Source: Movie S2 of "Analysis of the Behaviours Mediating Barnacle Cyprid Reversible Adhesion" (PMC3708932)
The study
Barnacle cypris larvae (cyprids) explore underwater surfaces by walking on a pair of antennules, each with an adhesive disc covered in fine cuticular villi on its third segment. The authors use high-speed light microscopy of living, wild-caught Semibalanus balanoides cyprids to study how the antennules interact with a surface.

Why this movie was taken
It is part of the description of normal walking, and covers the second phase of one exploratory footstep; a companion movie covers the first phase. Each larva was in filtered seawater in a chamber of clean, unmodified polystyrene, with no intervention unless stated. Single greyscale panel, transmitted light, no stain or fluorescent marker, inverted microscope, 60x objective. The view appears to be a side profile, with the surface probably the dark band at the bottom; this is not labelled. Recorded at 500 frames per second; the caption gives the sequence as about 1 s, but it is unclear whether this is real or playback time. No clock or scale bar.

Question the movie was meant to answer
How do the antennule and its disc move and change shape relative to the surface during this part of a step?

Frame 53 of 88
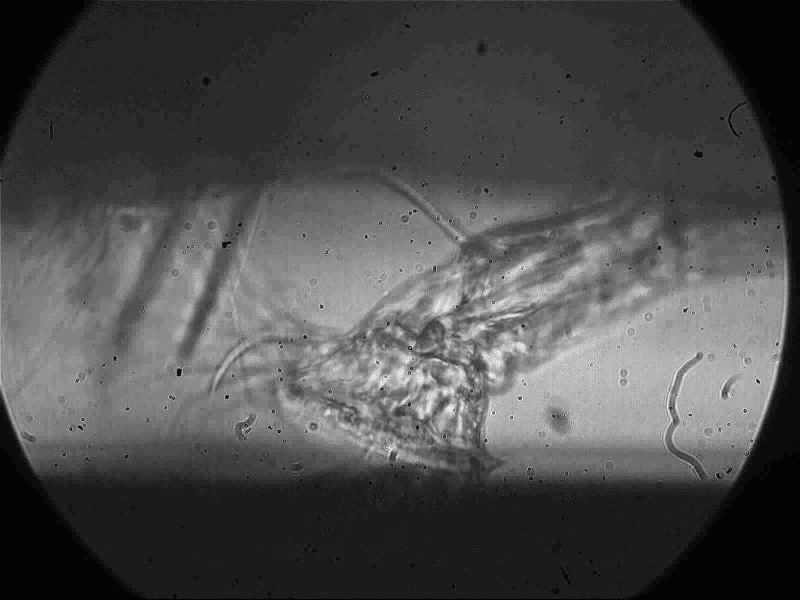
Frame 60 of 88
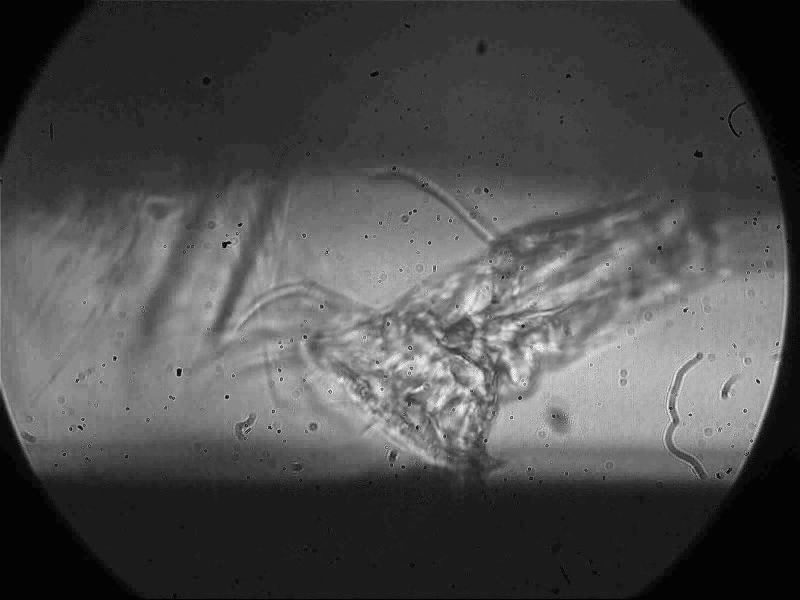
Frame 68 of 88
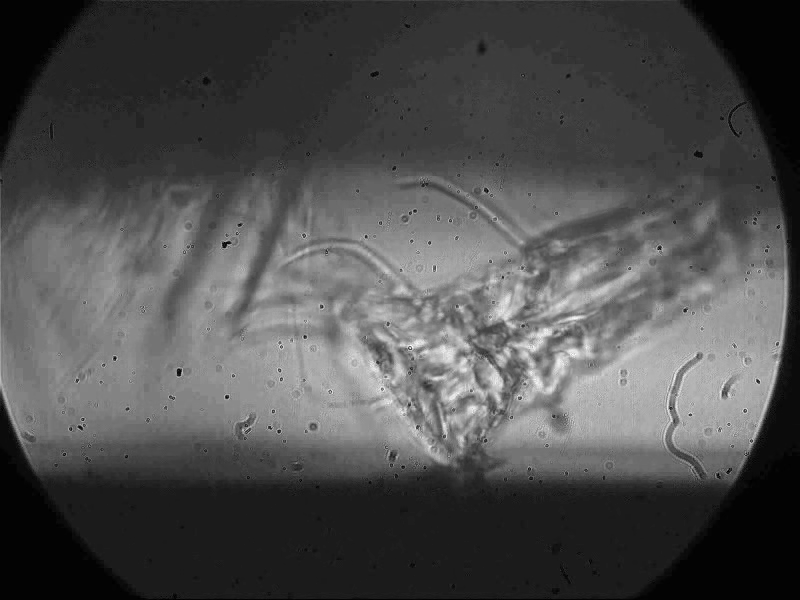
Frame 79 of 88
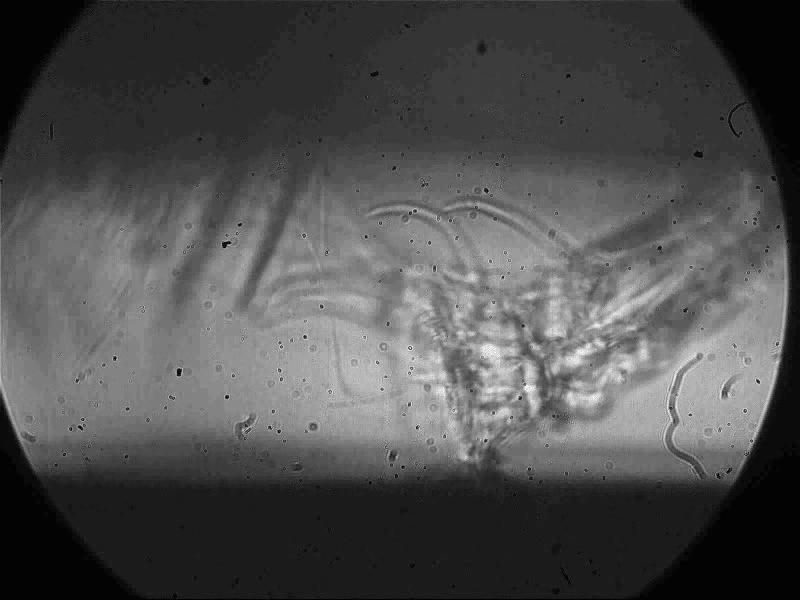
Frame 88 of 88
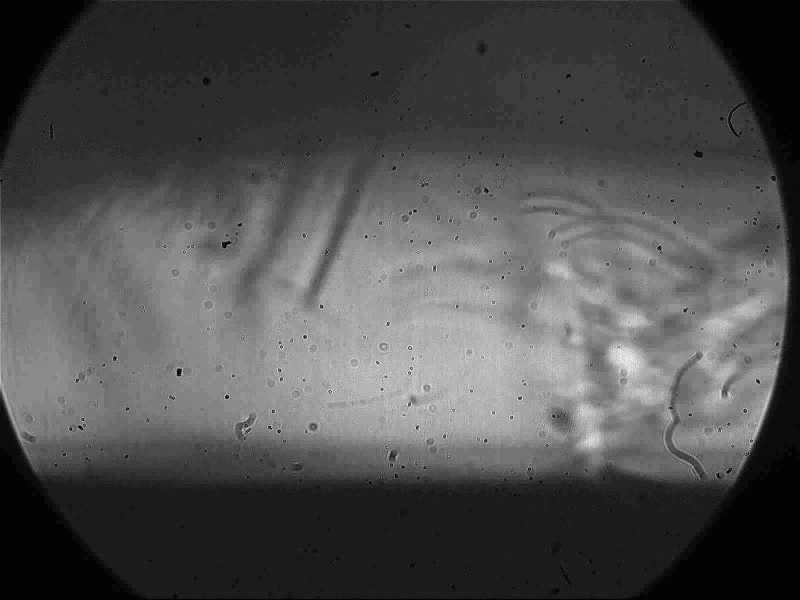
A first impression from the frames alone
The peel nearly stops at the last corner and becomes rotation about a pinned point. Seen: by frame 60 most of the underside is free. The dark foot at the far corner then keeps nearly the same place and width to about frame 73 while the third segment turns from about 30° to well past 50° and the limb keeps moving. It narrows only from the mid-70s and leaves its spot after about frame 80. Established: a uniform peel under a steady pull should keep advancing, often more easily as the angle steepens. Inference: this margin differs from the rest of the disc. It may bond more strongly, be a compliant flap that turns with the pull, or be held on purpose as a pivot until the next hold is secure.

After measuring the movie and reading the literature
Barnacle larva's foot tips over its last edge
In two filmed releases (2 of 2 that could be tracked), a barnacle larva's sticky pad came free from one side and then tipped over its opposite edge, which stayed nearly in place while the limb moved on; why that edge stays is untested.

What is not tested comes first. No force was recorded, contact was not seen from below, the two margins' bonding was not compared, and the rolling-disc movie (S3), the best negative control, was not opened. The cause of the pause is therefore inference.

A barnacle larva walks on two sticky discs; this movie shows one lifting. The reader noticed that the lift nearly stops at the last corner and becomes rotation. That is seen, with corrections. From about frame 50, earlier than stated, the disc turns about its limb-side margin. The outer spike of that margin stays within 2 px to frame 76 while the limb travels about 100 px at a steady rate. Fits to disc texture place the rotation centre at x=455-469 from frame 46 to 71, and synthetic rotations show the method would detect a distant pivot.

The pin is not perfect. The foot narrows from 56 to 49 px between frames 61 and 73, then to 24 px by 79. The centre drifts 10-14 px along the limb's direction, and from about frame 70 it drops below the surface, showing that translation has begun. Two rotation estimates disagree after frame 70.

A near-fixed pivot followed by release is thus found in 2 of 2 releases that could be tracked: this step and Movie S10, where the corner holds for about 18 frames of limb movement. S8 shows holding by the margin, but with reversing rotation and no release. Three other opened movies cannot test it. All are author-selected clips.

Why does the opening pause? In this step the joint above the disc stays 137-142 px from a nominal pivot, going up and over it. I favour, at about 50%, a lever: swinging round the margin adds little stretch, so turning need not advance the peel. But a constant distance largely restates that the pivot is fixed, so it does not prove this. A stronger bond, deliberate timing, or contact shrinking unseen in the dark blurred band all remain possible. The paper's nearly uniform villus density weighs mildly against a special margin.

The source paper, the nearest work I opened, already says that strides end at the front of the disc, that larvae often hang on by only the periphery, and that full removal is a second phase. Figures 1-3 were viewed; Figure 4, on forced detachment, was not. What remains new is a measurement of one step plus one repeat. Searches found nothing closer. I score it as a described behaviour, now measured.

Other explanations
(a) Margin bonds more strongly (about 15%). For: last to leave in S2 and S10, holding in S8. Against: the paper's SEM reports villus density nearly uniform except round the axial seta; secretion and fringe were not compared. (b) Held on purpose until the next foothold is secure (about 10%). For: two-legged walking needs a hold. Against: nothing measured; the other antennule is not visible; the paper says no muscle moves the disc cuticle, though limb timing could be controlled. (c) Compliant flap that stretches and turns: overlaps with the best explanation; the opposite drifts of foot core and outer spike fit it. (d) Optical limit (about 25% that the apparent pause in contact length is partly this): the contact lies in a dark blurred band, so real contact may shrink steadily unseen, which is the reader's own refuting case. The rotation centre argues against a long travelling front, but its 10-14 px drift allows a slow advance.

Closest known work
Nearest, opened: PMC3708932, the source paper. Same movies, holding by the disc periphery, then complete removal. What is left as new is only the measurement of a near-fixed rotation centre and limb arc. Others: PMC9254672 (opened, keyword passages): walking phases in Wanella cyprids; no disc release mechanics in those passages. PMC5046945 (opened, keyword passages): stick-insect pads whose peel crack sometimes stops or recedes at high shear, linked to sliding; no clear sliding of the outer spike here before frame 76. Abstract only: PMC3427509 (human heel-sole-toe vaulting), PMC5703941 (crack pinning at patterned interfaces). Non-open papers on cyprid walking were not searchable.

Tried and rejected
Straight-line fit of the free face locked onto inner texture and dirt. Threshold widths at rows 470-474, and at row 466 after frame 70, lost contrast. Rotation-centre fits after frame 76 in S2, after about 96 in S10 and in many S8 intervals had few inliers, high residuals or tiny rotation. Constant limb radius as independent proof of low peel force: rejected as circular. No durations given (88 frames at 500 fps is 0.18 s against a stated 1 s), and no micrometres (no scale for this movie). All tool calls are used, so nothing could be added in this revision; numbers were rechecked against the earlier outputs.

